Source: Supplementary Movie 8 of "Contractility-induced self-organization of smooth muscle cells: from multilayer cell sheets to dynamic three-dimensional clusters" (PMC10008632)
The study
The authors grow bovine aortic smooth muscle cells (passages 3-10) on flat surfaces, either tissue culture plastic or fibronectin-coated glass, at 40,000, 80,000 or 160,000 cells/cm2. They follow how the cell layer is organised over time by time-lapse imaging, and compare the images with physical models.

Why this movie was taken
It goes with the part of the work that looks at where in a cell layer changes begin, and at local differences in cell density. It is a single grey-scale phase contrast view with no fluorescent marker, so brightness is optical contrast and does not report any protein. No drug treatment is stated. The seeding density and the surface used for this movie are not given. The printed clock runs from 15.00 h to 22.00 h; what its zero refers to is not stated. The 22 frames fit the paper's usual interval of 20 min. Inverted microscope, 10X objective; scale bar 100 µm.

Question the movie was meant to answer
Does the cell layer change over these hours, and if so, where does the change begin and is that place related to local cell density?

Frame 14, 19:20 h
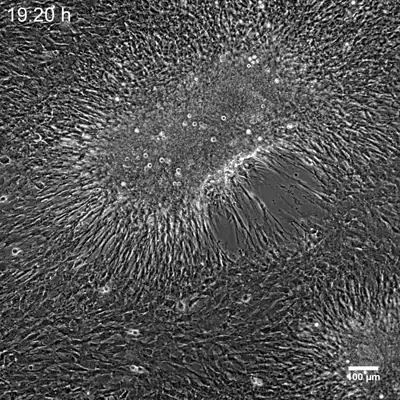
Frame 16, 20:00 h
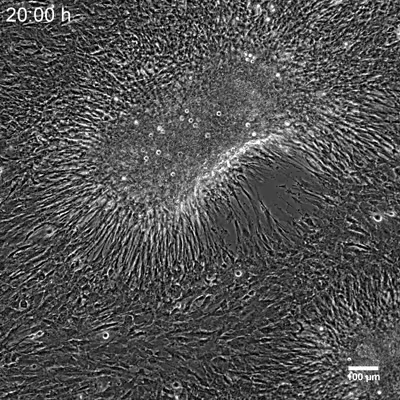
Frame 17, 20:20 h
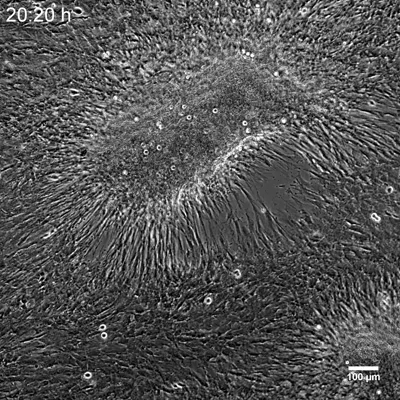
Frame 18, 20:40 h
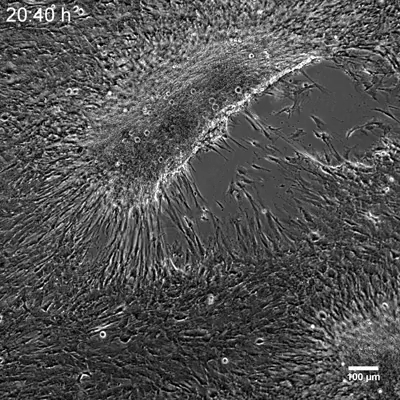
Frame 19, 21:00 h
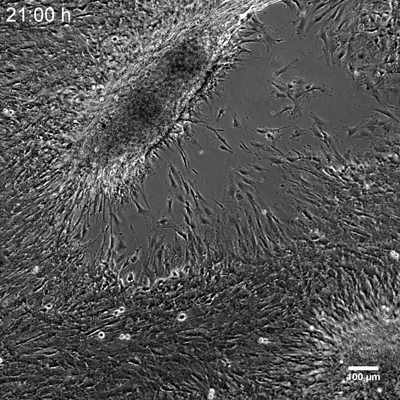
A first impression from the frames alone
Tear advances by stop-and-go: slowing, then a runaway loss of tethers, then slowing. Frames show recoil beginning at 19:00-19:20, slowing by 20:00 while strands still tether the ridge, new weak patches at 20:20 in two separate parts of the ring, and very large retreat at 20:40 and 21:00 as those places part, followed by slowing to 22:00. Inference: load passes to neighbouring tethers until a cascade starts; renewed myosin activation is an alternative. The 20:20 patches lie where the boundary later fails, so they look predictive.

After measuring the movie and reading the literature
Muscle cell sheet tears in pauses and bursts
In one movie, a crowded patch of smooth muscle cells pulled off the dish in steps (a small tear, about an hour of slow creep, then a sudden large break), but thin spots seen just before the break did not forecast where it would go, and what triggered it was not measured.

A crowded aggregate of smooth muscle cells is held to the dish by a ring of long, stretched cells. In this movie part of the ring gives way. The first reader saw a stop-and-go tear, explained it by load passing between tethers, and thought patches at 20:20 h foretold its path.

The forecast claim failed its test. Local texture before the burst forecasts later bare ground at chance (AUC 0.42-0.54). Of five gaps outside the old hole at 20:20, none was bare by 21:00 and one by 22:00, no better than the base rate. The same measure did see the first hole before it opened, though contrast of tethers and stranded cells limits it. The explanation itself, load transfer, is untested: there is no force, no myosin signal, and 20-min steps skip the cascade.

The uneven timing is real, in one event. Tissue behind the edge hardly moves until 18:40 h, steps at 30-67 um/h at 19:00-19:20, creeps at 15-33 um/h until 20:00, speeds up slightly, then jumps at roughly 200-260 and 320 um/h (poor matches in the jumps, but kymographs agree). Bare ground is 489-614 px for four frames, then 5930 and 11303. It slows rather than stops, and the ending is not plain slowing: a second burst of 95-122 um/h comes at 21:20-21:40. Drift and missing time are excluded. Failure begins at the right end of the old hole and then spreads round the ring, with lower-left opening a frame later. That fits load passing to neighbours, but would also fit a local rise in contraction.

Repetition is weak. Counting five tear events in the five movies with this one, two show a hold and then a larger break, and only this one holds for an hour. Movie 1's lower tear stalls for a single interval in bare area, while its tissue may still move. Its upper tear has no hold, Movie 4 makes one step, and Movie 2's tear stays held for more than a day.

The paper already states the main idea: brittle fracture, a velocity peak then arrest, opening in successive phases, and tear-off until the last bundle goes. Figs 1, 2, S3 and S4 were viewed; none plots this movie. What remains new is a description of one long hold and runaway, and a negative test of visible weak spots. I rate it a new case of a known kind, of modest interest.

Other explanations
1. A local rise in contractility triggers the burst (about 0.25, not exclusive with the above). For: motion rises slightly just before (2.2-4.7 px at 20:00>20:20); the aggregate darkens and compacts. Against: the neighbouring aggregate in the field moves 0-2.2 px, which speaks only against a field-wide trigger. Untested.
2. Adhesion weakening with time, independent of load (about 0.1). Against: failure starts beside the old hole, in one event. Untested.
3. Splice or clock jump (<0.03). Movie 2 is admitted to be two segments with a 10-20 min gap; here remote tissue changes by its usual amount at 17>18.
4. Smooth acceleration misread through 20-min sampling (about 0.15). For: the old hole and edge speed already grow in the last frame before the burst. Against: bare area 541, 489, 499, 614 then 5930, speed falls after the first step, and a second burst follows a slow frame.

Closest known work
Nearest, opened: PMC10008632 (the source). Same: threshold detachment, acceleration then arrest, opening in successive phases, progressive tear-off. Left as new: the description of one event with about an hour of creep, a runaway, and a later burst, and the negative result on weak-patch prediction.
PMC6398478 (opened only at searched words): contraction-driven detachment of epithelium inside alginate tubes, at a constant rate in MDCK; same cause, but steady rather than stepwise and different geometry.
Not opened, abstract openings only: PMC13469578 (spontaneous hole formation model; not stepwise retreat), PMC2925891 and PMC5098996 (bond-cluster cooperativity and loading; molecular, not tissue scale), PMC10165398 (partial adhesion loss promotes further loss in single cells).

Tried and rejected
Raw low-texture fraction as a 20:20 precursor: a control region that never failed (0.012) exceeds the right region (0.008) at f17, though the lower-left region is slightly higher (0.018). Normalised texture (AUC 0.42-0.54) and fine gap search (0 of 5 by f19, 1 of 5 by f22) also gave no prediction. Small precursors cannot be excluded. Template tracking through Movie 1's burst lost correlation (0.12-0.34). Drift and splice rejected. Movies 5, 6, 7, 9 not opened. Eight literature searches, mostly off target, so absence from print is not shown.

